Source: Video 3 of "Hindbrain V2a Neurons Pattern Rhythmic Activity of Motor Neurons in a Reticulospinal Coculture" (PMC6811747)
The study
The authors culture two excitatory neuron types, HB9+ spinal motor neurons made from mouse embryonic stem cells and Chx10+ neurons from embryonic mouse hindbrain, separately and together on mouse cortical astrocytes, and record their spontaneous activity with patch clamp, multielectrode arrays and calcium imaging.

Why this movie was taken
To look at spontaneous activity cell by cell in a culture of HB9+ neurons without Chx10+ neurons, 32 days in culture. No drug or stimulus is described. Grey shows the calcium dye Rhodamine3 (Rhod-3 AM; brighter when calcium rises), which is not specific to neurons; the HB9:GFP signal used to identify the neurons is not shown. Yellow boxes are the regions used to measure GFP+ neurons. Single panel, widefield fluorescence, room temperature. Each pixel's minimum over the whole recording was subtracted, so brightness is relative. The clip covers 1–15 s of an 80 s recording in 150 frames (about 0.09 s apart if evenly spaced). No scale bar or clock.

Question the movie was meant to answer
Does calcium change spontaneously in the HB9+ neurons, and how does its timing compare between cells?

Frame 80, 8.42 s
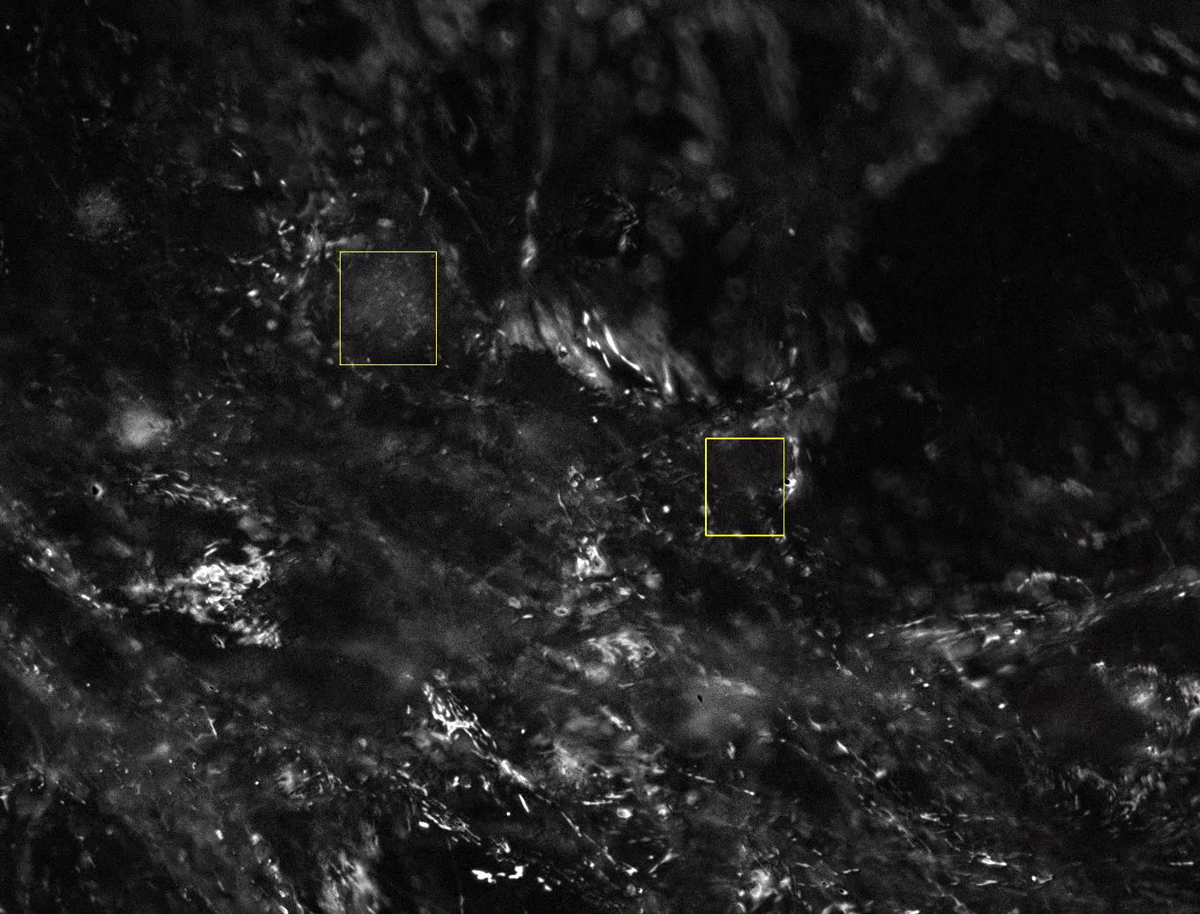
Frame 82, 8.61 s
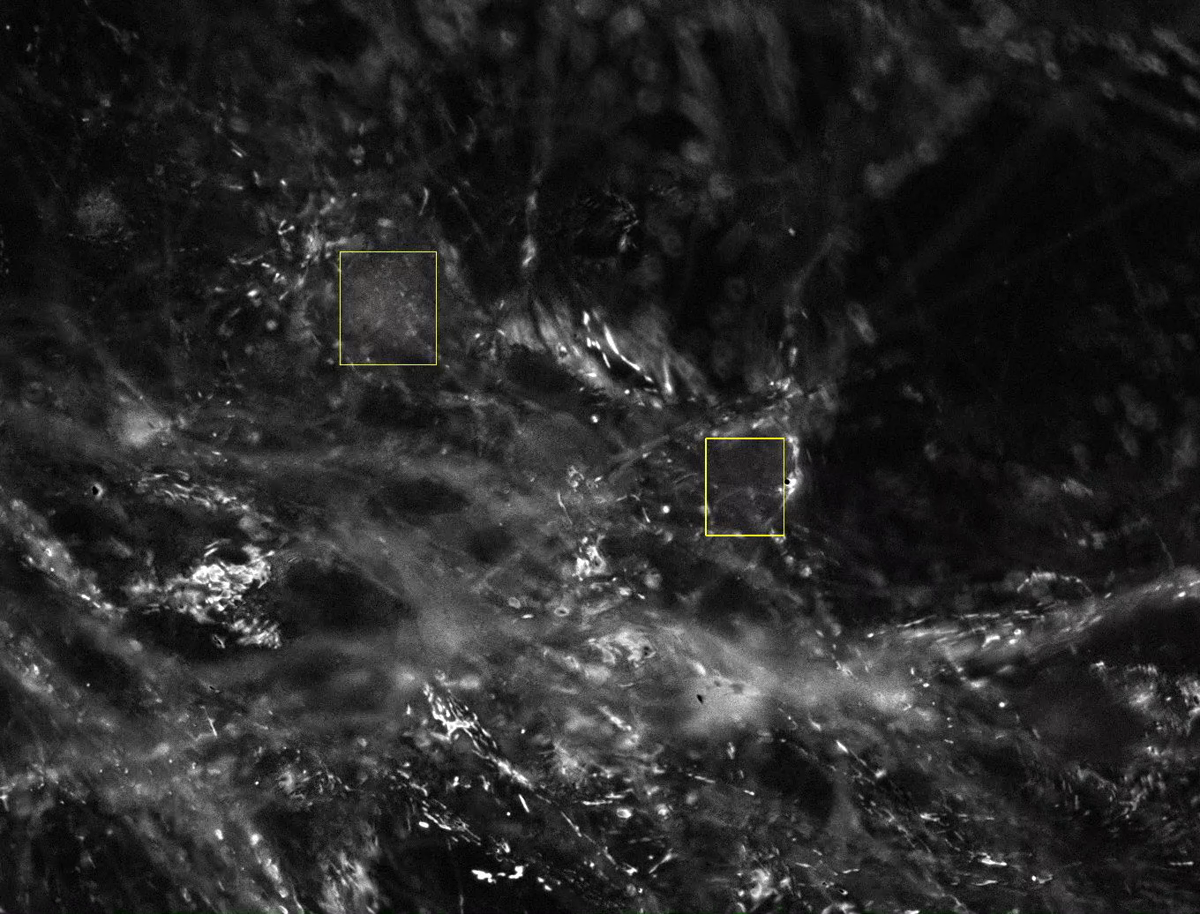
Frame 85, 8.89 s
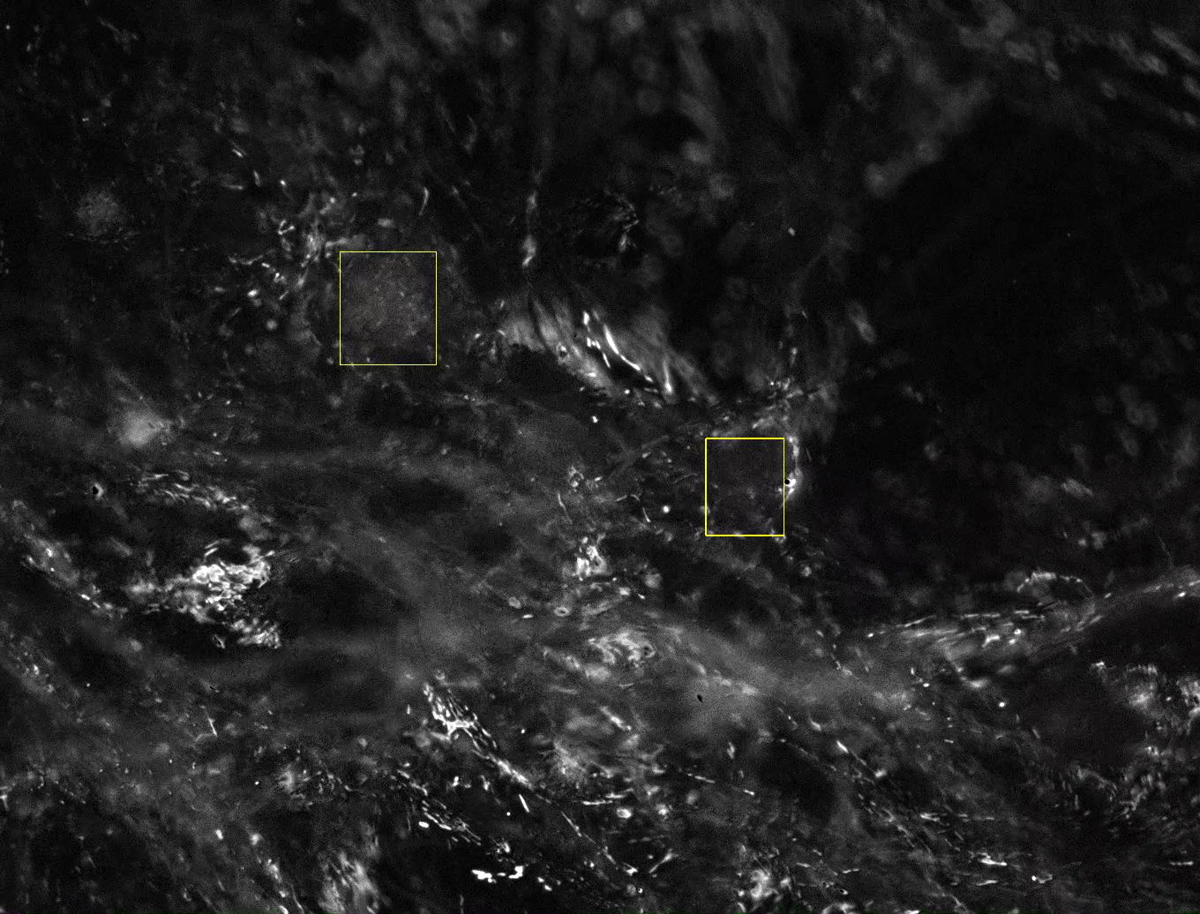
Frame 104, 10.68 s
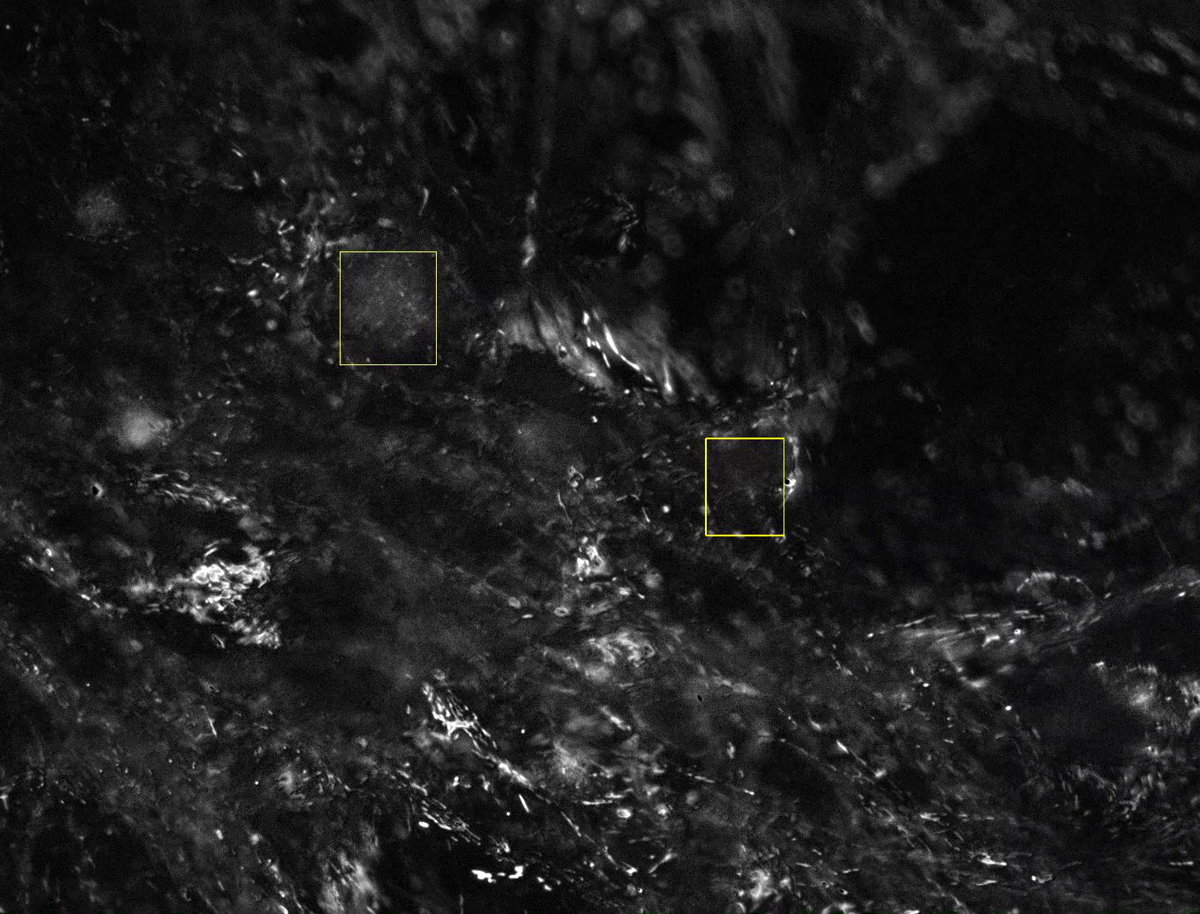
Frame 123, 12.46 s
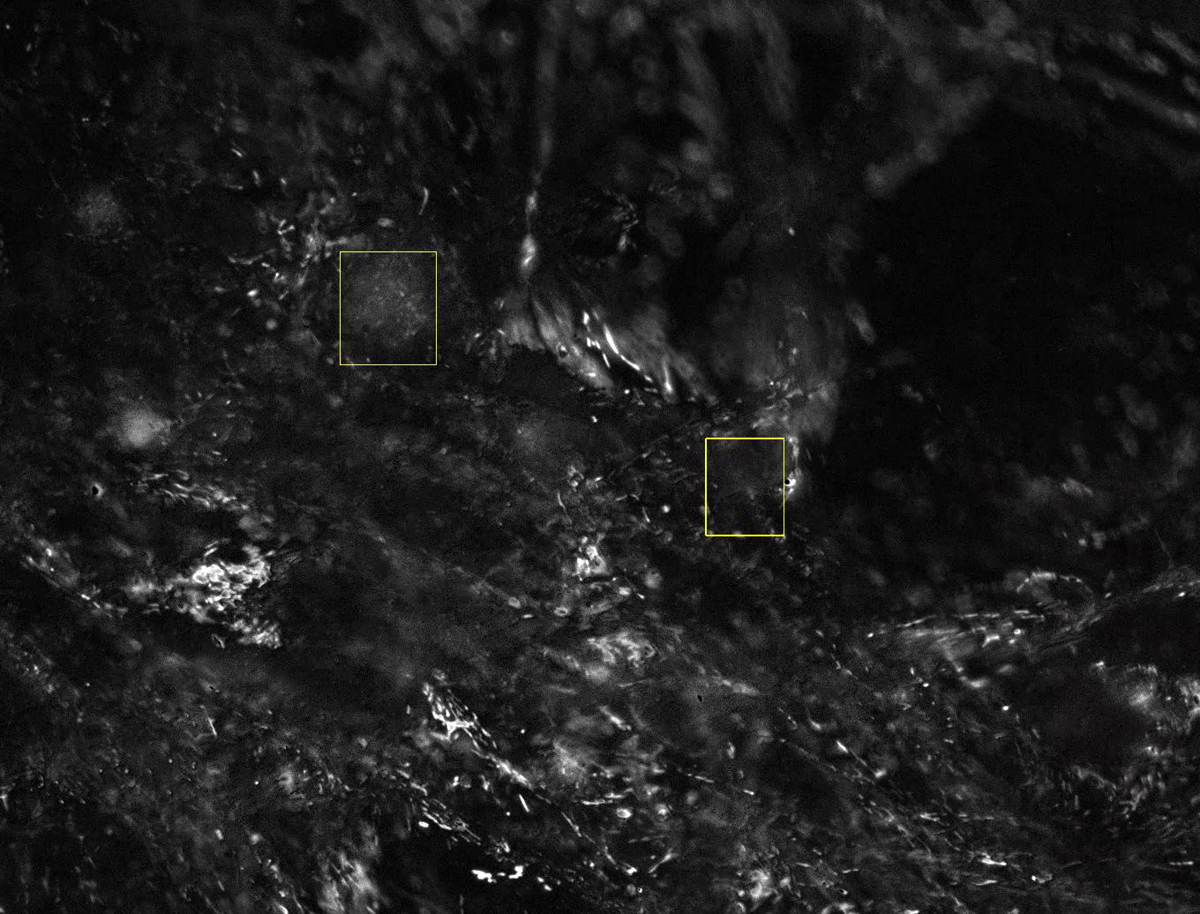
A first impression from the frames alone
An aborted burst: the usual leader fires, a local bundle follows one frame later, then spread fails. Seen: the cell below the right box fires at 10.21 s, the lower-left bundle flares at 10.30-10.40 s about as strongly relative to its surroundings as at the third onset, and the rest of the network stays quiet. The beaded neuron also fires at 10.30 s. This comes 1.9 s after burst three, yet burst five spreads only 1.2 s after burst four, so elapsed time alone does not decide spread. Inference: there is a recruitment threshold beyond the first subnetwork, and a subgroup can burst on its own.

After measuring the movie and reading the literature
A small, partial burst that does not spread
Once in a 14-second movie of a motor-neuron culture, between two network-wide calcium bursts, a few nerve fibres lit up over about 0.2 s while the two measured cells and most of the network stayed quiet; one cell flashed just before, but it flashes alone so often that it cannot be called the trigger.

This motor-neuron culture shows five network-wide calcium bursts in 14 s. The first reader reported a sixth attempt, near 10.3 s, that failed to spread. What cannot be tested here: how many neurons took part, whether they are connected, and whether spread has a threshold. There is one such event.

The event itself is there. A bundle of fibres at the lower left lights in frames 100 and 101, and then, which the reader did not mention, a long diagonal fibre lights in frame 102. With a bundle mask drawn from burst three, the rise is 8 standard deviations above quiet frames. By lit area it is the largest event between bursts: 1.7% of the field, against at most 0.9% in other quiet frames and 20-38% in bursts. Both boxed cells stay flat. The other burst-active pixels do jump at frame 99, their largest quiet-frame jump (z 3.0), but after a dip at 98 and with nothing left by 101.

The 'usual leader' is not established. The cell fires in frame 99, but it fires alone ten times between bursts. It precedes one of five bursts by a frame, or two of five with a looser threshold; neither exceeds chance (p = 0.50, 0.17). Counting the partial event, p is 0.18 or 0.05. It does have the earliest half-rise in three of five bursts, mostly by small margins, while the bundle is earlier in the other two. The beaded neuron fires about 24 times on its own schedule.

All ten larger pieces of the bundle rise together, so the bundle alone could be one cell with its body out of view; the cell at frame 44 lights long neurites by itself. The diagonal fibre starts 0.1-0.2 s later, too late for conduction in one axon, so I infer at least two neurons. Neither element otherwise fires in 78 quiet frames, bar one small spot, and the bundle is ahead of the diagonal fibre in four of five full bursts. Chance overlap (about 5 in 78, post hoc) remains possible.

In the younger HB9+ culture (S2) two patterns recur separately: footprints correlate 0.43-0.84 and 0.45-0.71 within sets, at most 0.33 between; each could be one cell. In the Chx10+ culture (S4) a few cells flicker once between bursts.

The paper reports only 'some synchrony' and plots two cell bodies that miss this event. Tiny bursts beside global ones are known from cortical cultures, and local groups that may or may not ignite a network from models. This is a real, once-seen partial event of a known kind, with no proven leader.

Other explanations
1. Chance overlap of independently firing neurons. For: leader and beaded neuron fire on their own schedules; a single neuron lights long branching neurites at frame 44. Against: bundle and diagonal fibre are otherwise silent between bursts yet fall within two frames, and in the order of 4 of 5 bursts. About 32%.
2. Bundle is one neuron with its body out of view, and the diagonal fibre is its branch. For: all 10 pieces of the bundle rise together. Against: the diagonal fibre is a separate step 0.1-0.2 s later. About 9%.
3. Weak network-wide rise. For: other burst pixels have their largest quiet-frame jump at frame 99 (z 3.0). Against: it follows a dip, precedes the bundle and is gone at 101; boxed cells flat. About 3%.
4. Compression or brightness artefact. For: the dip at 98 and diffuse rebound at 99. Against: the signals at 100-102 are thin and fibre-shaped, decay over several frames, and do not fall on the refresh frames (31, 61, 91, 121). About 1%.

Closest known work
PMC1420316 (passages opened), nearest: cortical cultures on electrode arrays have 'tiny bursts' on fewer than 5 electrodes, clearly distinct from global bursts. Same: a small local event beside network-wide ones. Differs: cortex, electrodes, no view of fibres.
PMC5549760 (passages opened): local communities amplify background spikes and can start bursts; in the model a mild stimulus recruited either few or many neurons. Differs: cortical arrays and model.
PMC6554329 (one passage opened): describes threshold-governed bursts and leader subnetworks, and warns that leader sites may be only stations on a path starting outside the recorded area.
PMC4815764 (passages opened): sub-populations activate in partly fixed order in cortical bursts.
PMC7198714 (passages opened): spinal cultures with asynchronous intrinsic spiking and network bursts; Hb9 interneurons joined bursts but could not initiate them. Differs: slices, interneurons.
PMC4177675 (opened): no match for 'aborted'. PMC3704672 (leader neurons) seen in search only.
Left as new: only the setting, a single partial event seen at fibre level in a sorted HB9+ culture; none such turned up in 9 searches.

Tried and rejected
- Leader as trigger: not supported; precedes 1 of 5 (strict) or 2 of 5 (loose) bursts, p = 0.50 and 0.17; with the partial event 0.18 and 0.05. Not disproved.
- Beaded neuron as part of the event: rejected; about 24 detections in 150 frames with its own rhythm.
- Weak network-wide rise: unlikely, though frame 99 is the largest quiet-frame jump elsewhere, z 3.0.
- Several neurons within the bundle: could not be told; all 10 pieces rise together.
- Event-selected mask is circular: replaced by a burst-defined mask, and the event survives.
- Elapsed time: intervals are right (about 1.8 s after burst 3's onset; 1.2 s between bursts 4 and 5), but one failure against one success cannot test refractoriness or threshold.

